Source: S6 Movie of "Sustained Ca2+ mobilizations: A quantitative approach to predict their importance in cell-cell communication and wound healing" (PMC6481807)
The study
The authors scratch-wound confluent sheets of human corneal limbal epithelial (HCLE) cells in culture and use live confocal imaging to study calcium signals, communication between cells and cell migration, including tests of purinergic receptors and pannexin channels.

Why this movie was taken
It is the control of a pair. Cells were treated for an hour with 100 µM scrambled Panx peptide, the control for the pannexin-inhibiting peptide 10Panx used in the partner movie, then scratch-wounded. Single grayscale panel. The caption says the cells were loaded with Fluo-3AM (calcium dye), but the text and matching figure say SiR-Actin, a live F-actin probe; the appearance of the frames fits SiR-Actin, though the caption leaves this unsure. Zeiss 880 confocal, 20x, one image every 5 min for about 16 h (200 frames). No clock is printed. Scale bar 66 µm.

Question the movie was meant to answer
How do the cells at the wound edge and further back behave over the hours after a scratch under the control peptide, and what happens to the wound area?

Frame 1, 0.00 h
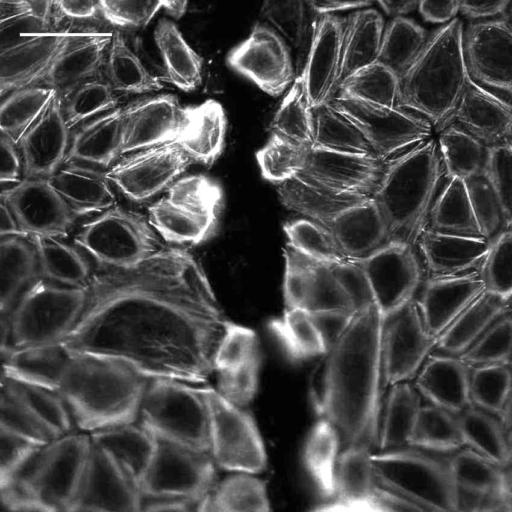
These human corneal limbal epithelial cells form a sheet held together by cell–cell junctions, each cell carrying a cortical actin belt and stress fibres that transmit tension to its neighbours and the substrate. The signal traces belts, parallel cables and radiating bundles while cell interiors and nuclei stay dark, which fits SiR-Actin reporting F-actin far better than Fluo-3, a diffuse cytosolic calcium dye; SiR-Actin has also been used on these cells in a similar 10Panx scratch assay (PMC9117764). In corneal epithelia, injured cells are known to release ATP, purinergic receptors then raise calcium, and blocking pannexin-1 slows closure (PMC9117764). The scrambled peptide should leave pannexins working, so this movie sets the baseline against which 10Panx is judged.

The sheet has just been cut and has not visibly begun to heal. A cell-free strip separates two ragged margins; it is very uneven, about 50 µm wide in the middle, 20–35 µm over much of the rest, and only about 15 µm at a neck where rounded cells face each other. Several margin cells are rounded, compact and very rich in signal, probably because the scratch damaged or partly detached them and their cortex contracted, although their height also stacks more actin into the optical section. Other edge cells remain flat, without clear broad lamellipodia. Behind them, cells are still polygonal and closely packed, with straight stress fibres, some converging on shared vertices, and no common orientation toward the wound.

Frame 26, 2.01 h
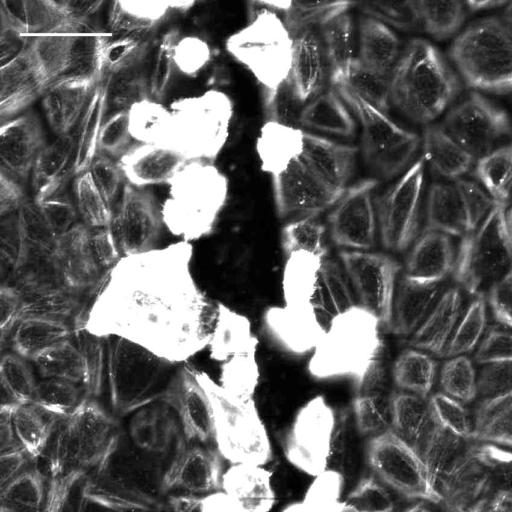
The scratch's damage is still unfolding at the margin, while the intact sheet behind it starts to move. Within the first hour, many edge cells become intensely bright, including flat cells that looked intact at first. On the right, a long margin cell pulls away from its neighbours and collapses into a compact mass, widening the gap locally. On the left, the large edge cell brightens throughout and separates from the cells beside it. These cells then barely move, so they are probably injured or dying: leaky membranes would admit calcium, driving actomyosin contraction, and more probe, so their brightness need not mean more F-actin. In other scratch assays, cells also go on dying for hours after the cut (PMC3167843).

From about 1 h, living cells on both sides converge on the wound at roughly 10–17 µm per hour, deep rows included. On the left, cells well behind the margin have advanced nearly 30 µm by 2 h while those next to the stalled, bright cells gain only about 5 µm, so the rows between are squeezed; some become narrow and carry long fibres roughly parallel to the wound. On the right, a cell beside the collapsed mass develops radiating cables and its neighbours reclaim most of the vacated space. The open area first grows by about a tenth, then ends about 30% below its starting value, although the widest middle stretch stays near 55 µm.

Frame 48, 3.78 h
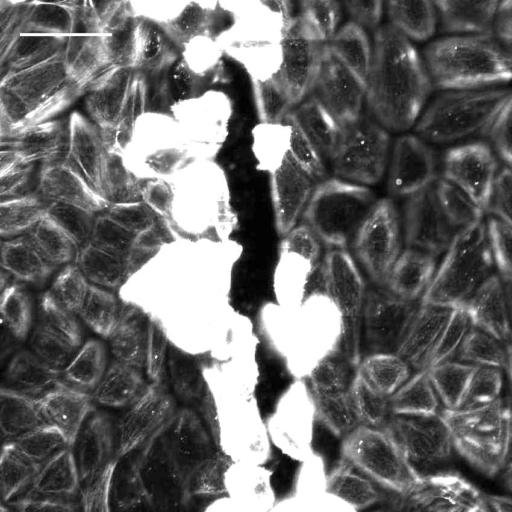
The moving sheet now carries the wound margin with it, and the wound closes from both sides. Left followers beside the middle of the wound speed up to about 20–27 µm per hour and right ones move at about 7–13, while the open area falls by more than half. On both sides, the bright, probably injured cells are carried inward: the large left cell and the collapsed right mass each shift roughly 25 µm, fairly steadily. They are probably passive cargo, since they move largely as intact bodies while intact cells fill the space behind and beneath the right mass.

The gap narrows most beside the large left cell, by more than half, but much less higher up; near the top, bright cells now meet across it. On the upper right, the smooth actin-lined edge barely advances, yet the flat cell behind it becomes narrower as followers move in. This suggests crowding or pushing from behind there, although basal protrusions could be hidden by the glare. The left cell's remaining dark patches also fill in, consistent with continued probe uptake.

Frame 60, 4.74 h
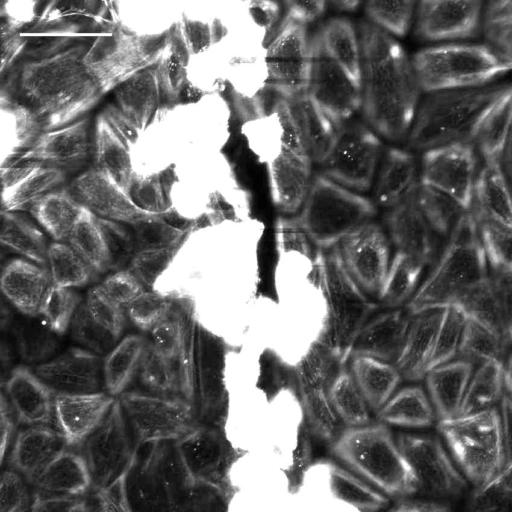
Closure continues at about the same pace but unevenly, with the left sheet doing most of the work. Left follower cells beside the middle of the wound advance about 25–30 µm in an hour, those above and below about 10–17 µm, keeping their neighbours and actin-rich borders, so they travel as a cohesive sheet. On the right, deeper cells shift about a third as far as the fast left ones, while the smooth upper edge hardly moves.

The large, probably injured left cell meets the collapsed right mass at about 4.3–4.4 h, splitting the wound into a narrowing upper slit and a lower pocket. This is contact between damaged bodies, not proof that living sheets have joined, because saturation hides the cells beneath.

The left cell's rear advances about 25 µm but its front only about 15 µm. Below it, a flat cell narrows between advancing followers and the nearly stalled bright column. Both suggest compression from behind, though contraction could shorten the large cell. Upper-left bright bodies deform and fray as followers fill in, so not all this cargo stays intact.

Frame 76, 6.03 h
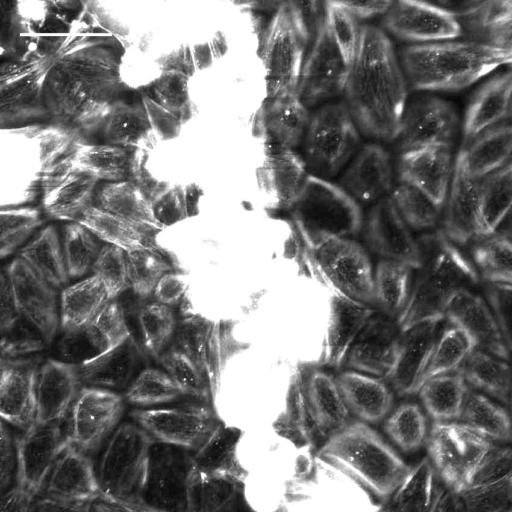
The system has lost almost all of its visible gap, though this may not yet be a true epithelial seal. The lower pocket disappears by about 5.6 h and most of the upper slit between 5.8 and 6.0 h, leaving one dark notch roughly 15 µm across beside the right edge. At first the left bright bodies push across the slit. At the end, the right edge cell spreads the other way to fill the remaining sliver, so the previously stalled edge could still move. The seam is saturated, hiding any new junctions.

Left followers beside the middle of the wound still lead, advancing about 20–35 µm against 7–11 µm on most of the right, so bright bodies touching across the wound has not stopped them. Upper-left and lower-left cells gain only about 10–17 µm. Behind the seam, a left cell elongates and gathers parallel actin bundles toward the wound, suggesting tension along the migration path. The large injured cell shifts along the wound toward the upper slit and overlaps the former right edge.

Damage also continues: a flat upper-left cell becomes intensely bright by about 5.2 h, then rounds up, suggesting delayed contraction or death.

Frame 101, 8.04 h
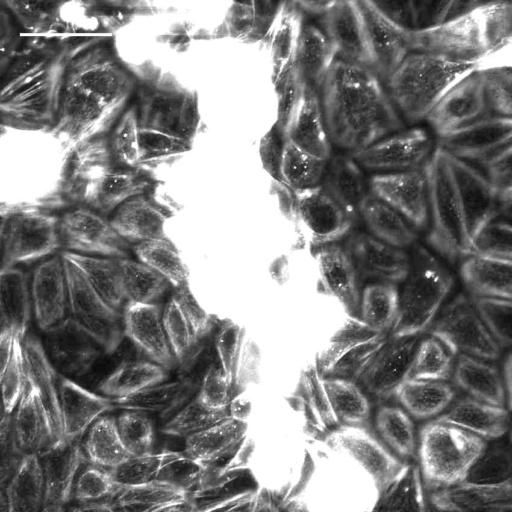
The left sheet keeps flowing after the gap has closed, compacting and remodelling the healed region. The last notch beside the right edge fills by about 6.4 h, yet left cells beside the middle seam still travel at about 17–20 µm per hour until about 7.7 h, increasingly along the seam toward the lower field as well as toward it, for roughly 35–45 µm in all. Closure alone therefore does not stop them; the plug may hide free space, or moving cells may simply stay polarized. Upper-left cells nearly stop, and right cells move about 4–10 µm per hour. A right cell beside the seam shrinks from about 40 to 27 µm long and rounds up, as expected if it is squeezed between followers and injured bodies.

The lower seam narrows by up to about 40% as left cells advance, while its middle does not thin and shifts rightward. Remaining dark notches on the upper left fill, and cells there form a straight, actin-lined front. From about 7.1 h bright material recedes near the top, and later at the bottom end, exposing actin-bearing cells in the former seam. This is the first hint of living cells bridging it; elsewhere, saturation still hides any junctions.

Farther back, lower-left cells display thick, nearly parallel stress fibres and right-hand cells elongate around a shared vertex, probably redistributing tension. One upper-right cell brightens diffusely, which could be contraction or late injury.

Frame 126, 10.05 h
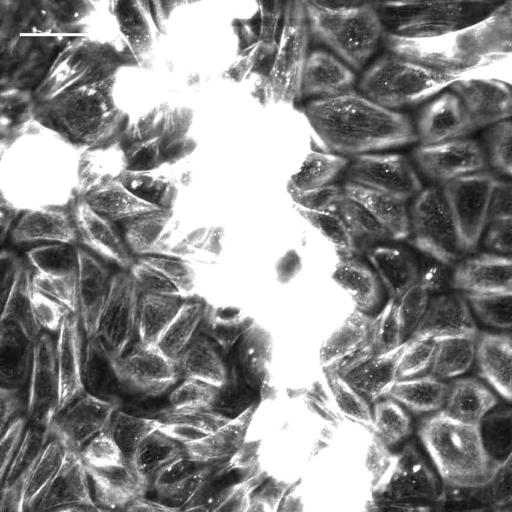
The healed region is being remodelled as the left flow decelerates and the two sides press on each other. Left followers beside the middle seam slow to about 5–10 µm per hour, roughly a third of their speed at closure, probably because crowding now resists them, and gain about 10–20 µm in all; the bright injured mass moves up to about 15 µm with them rather than thinning much. Living cells at its right margin are displaced backward by about 10–15 µm, yet right cells behind them barely move, so those between are probably compressed and rearranged. Upper-right cells still approach by a similar distance, while sliding along the wound. A large cell there becomes shorter along the wound and longer across it.

Living tissue is also emerging within the seam. Upper-right cells with long actin fibres are progressively exposed from about 9.0 h. From about 9.4 h, a fibre-bearing patch appears in the middle, and by 10 h it joins the left sheet. This suggests cells crawling beneath the dead material as it peels away, although simple uncovering is possible. At the upper left, cells fan into several streaked lobes facing the seam, possibly overlapping protrusions. Most of the seam stays saturated, so a continuous epithelial seal remains unproven.

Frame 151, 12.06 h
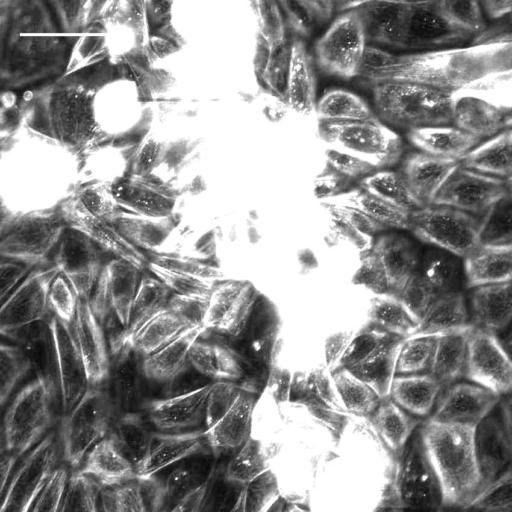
The left sheet still creeps forward and living tissue is replacing more of the dead plug, while the right sheet rearranges. Left followers beside the middle seam gain only about 10–16 µm in two hours, but line up into a stream of elongated, fibre-rich cells aimed at it, and the front of living tissue there gains about 40 µm. The injured mass shifts only about 15 µm, so much of that gain must come from thinning or uncovering of the plug.

At the lower neck, actin-bearing tissue now spans between the two remaining masses, the best evidence so far for living cells bridging the wound, though a sealed junction is still not shown.

On the right, the large upper cell shortens from about 75 to 55 µm as a smaller neighbour slides along the wound against it. Below, cells reorient across the wound and extend streaked tips toward it, suggesting traction or crawling beneath the plug as well as compression. At the upper left, an injured body rounds into a sphere, possibly detaching.

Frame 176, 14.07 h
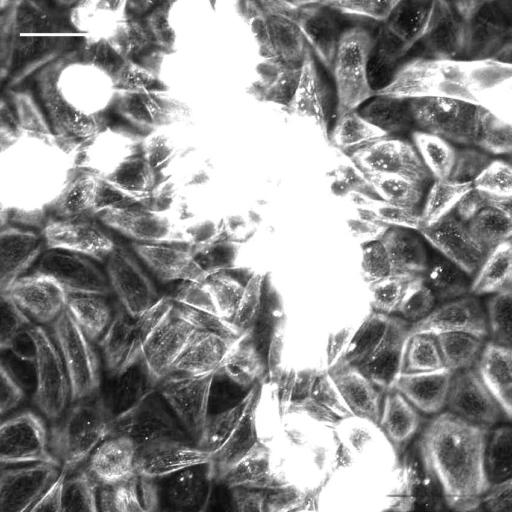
The system has stopped converging and is now relaxing, with both sheets easing back from the seam. Left cells well behind the middle seam and near its upper part drift about 10–15 µm away from it, and right-hand cells shift a few micrometres to about 10 µm the other way; because the two sides move apart, field drift cannot explain it. The left stream breaks up: its leading fibre-rich cell shortens by nearly half, mostly by about 13.4 h, and its long parallel cables give way to broader cells. A spindle-shaped cell farther back also widens as it retreats. Together these suggest that directed tension is falling and compressed cells are re-expanding, probably because contact with the opposite side and crowding remove the drive forward.

The plug is not displaced evenly. Its upper part moves about 10 µm rightward, and some right-margin cells retreat up to about 20 µm, while its lower neck stays put. Its upper-left flank recedes, exposing fibre-bearing cells, and the lower mass dims to reveal actin-outlined cells, but a dark opening in the middle fills by about 13.4 h. Living tissue still spans the neck.

The rounded upper-left body drifts about 25 µm backward yet stays in the focal plane, so it has not detached. The bright upper-right cell keeps about the same signal while its end tapers, which could be contraction or pulling.

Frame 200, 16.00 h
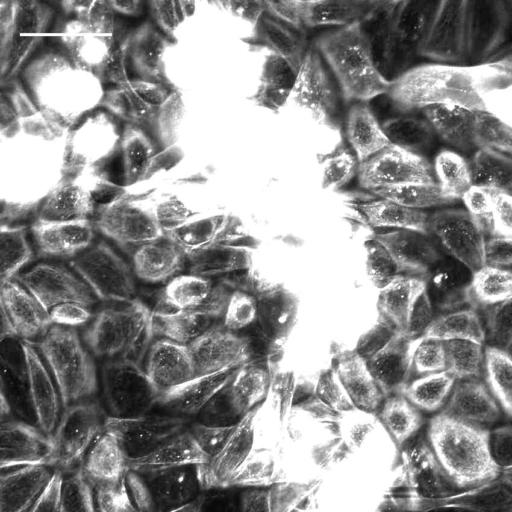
The sheet ends the recording remodelling within itself rather than migrating into the seam. Left-hand cells beside the middle seam ease a further 10 µm or so away from it. Those that had carried long cables become rounder or polygonal with cortical rims and fewer parallel stress fibres, supporting a further fall in directed tension.

Some cells shrink into small, bright-rimmed profiles on both sides. A round left cell contracts from about 37 µm across to a lens roughly 27 by 15 µm; another near the lower plug appears by 14.7 h and persists without dividing. In other epithelia, crowding makes live cells shrink and extrude (PMC12571905), so these may be extruding, although late injury is possible.

The plug's left flank recedes, exposing nucleated, fibre-bearing cells, and its lower mass reveals more actin bundles. Its core remains saturated, so the wound looks closed but its seal stays unproven.

One cell is lost abruptly beside the upper-left bodies: at about 15.8 h a flat cell suddenly brightens and contracts, and within ten minutes a dark space about 20 µm across opens in its place above a taut actin bundle. This resembles the early edge-cell collapses and is probably sudden death or detachment. The bright upper-right cell holds its signal while its tip blunts.

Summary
Corneal epithelial cells form a tension-bearing sheet through cortical actin belts and stress fibres; the signal's filamentous pattern supports SiR-Actin. After scratching, margin cells became intensely bright and some collapsed during the first two hours, probably from injury. Living cells on both sides, deep rows included, began to converge from about 1 h, first squeezing up behind the stalled margin and then carrying bright bodies into an uneven gap about 15–50 µm wide. Left followers beside the middle of the wound moved fastest, about 20–29 µm per hour from 2 to 7 h, against about 7–13 on most of the right. Bright bodies from both sides first touched at about 4.3 h; almost all visible gap was gone by 6.0 h and the last notch by about 6.4 h.

Closure did not stop the left cells at once: they kept about 17–20 µm per hour until about 7.7 h, then slowed to 5–10, probably through crowding, and aligned into a fibre-rich stream by 12 h while right cells rearranged. Actin-bearing tissue appeared within the seam from about 7 h and spanned its lower neck by 12 h. After 12 h both sheets eased back from the seam, the stream dissolved, cells became rounder or polygonal, and some became small and bright-rimmed. A saturated plug remained.

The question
The movie answers partly. Under scrambled peptide, many edge cells brightened and became a plug, while cells further back advanced cohesively, elongated, then rounded or repacked. Visible wound area was about 10,400 µm² at the start, rose briefly by a tenth as an edge cell collapsed, fell to about 7,300 at 2 h and 3,000 at 3.8 h, and was essentially gone by 6.0–6.4 h, although bright bodies caused part of that loss. The 8.04 h frame shows no visible gap; 12.06 and 16.00 h show remodelling around the plug. Saturation prevents proof that living cells sealed the whole wound. In the partner 10Panx movie a narrow slit is still visible at 8 h, but with one field each, differently shaped wounds and no calcium signal, this pair cannot show what pannexins contribute.

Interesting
1. Probably dying edge cells become a plug that followers push, and living tissue later appears within it. It could be a temporary scaffold or an obstacle. I am confident about the transport, moderately about crawling beneath it. A death dye, nuclear label and z-stacks would show which cells lie where; removing debris would test its effect.

2. Left cells kept moving fast for more than an hour after visible closure, aligned most strongly by 12 h, then lost their cables and drifted back. Hidden free space beneath the plug could sustain directed tension until living edges meet, and compressed cells could then re-expand. Confident of the sequence, unsure of the cause. Traction-force imaging with a junction marker, and laser cuts of the cables, would test this.

3. Small, bright-rimmed cells appear late on both sides, and at about 15.8 h one upper-left cell flashes bright, collapses and leaves a hole. Crowding could be extruding cells, but late injury or probe and light toxicity is possible. Low confidence. Z-stacks with caspase and membrane-integrity reporters, plus unwounded controls imaged identically, would separate these.

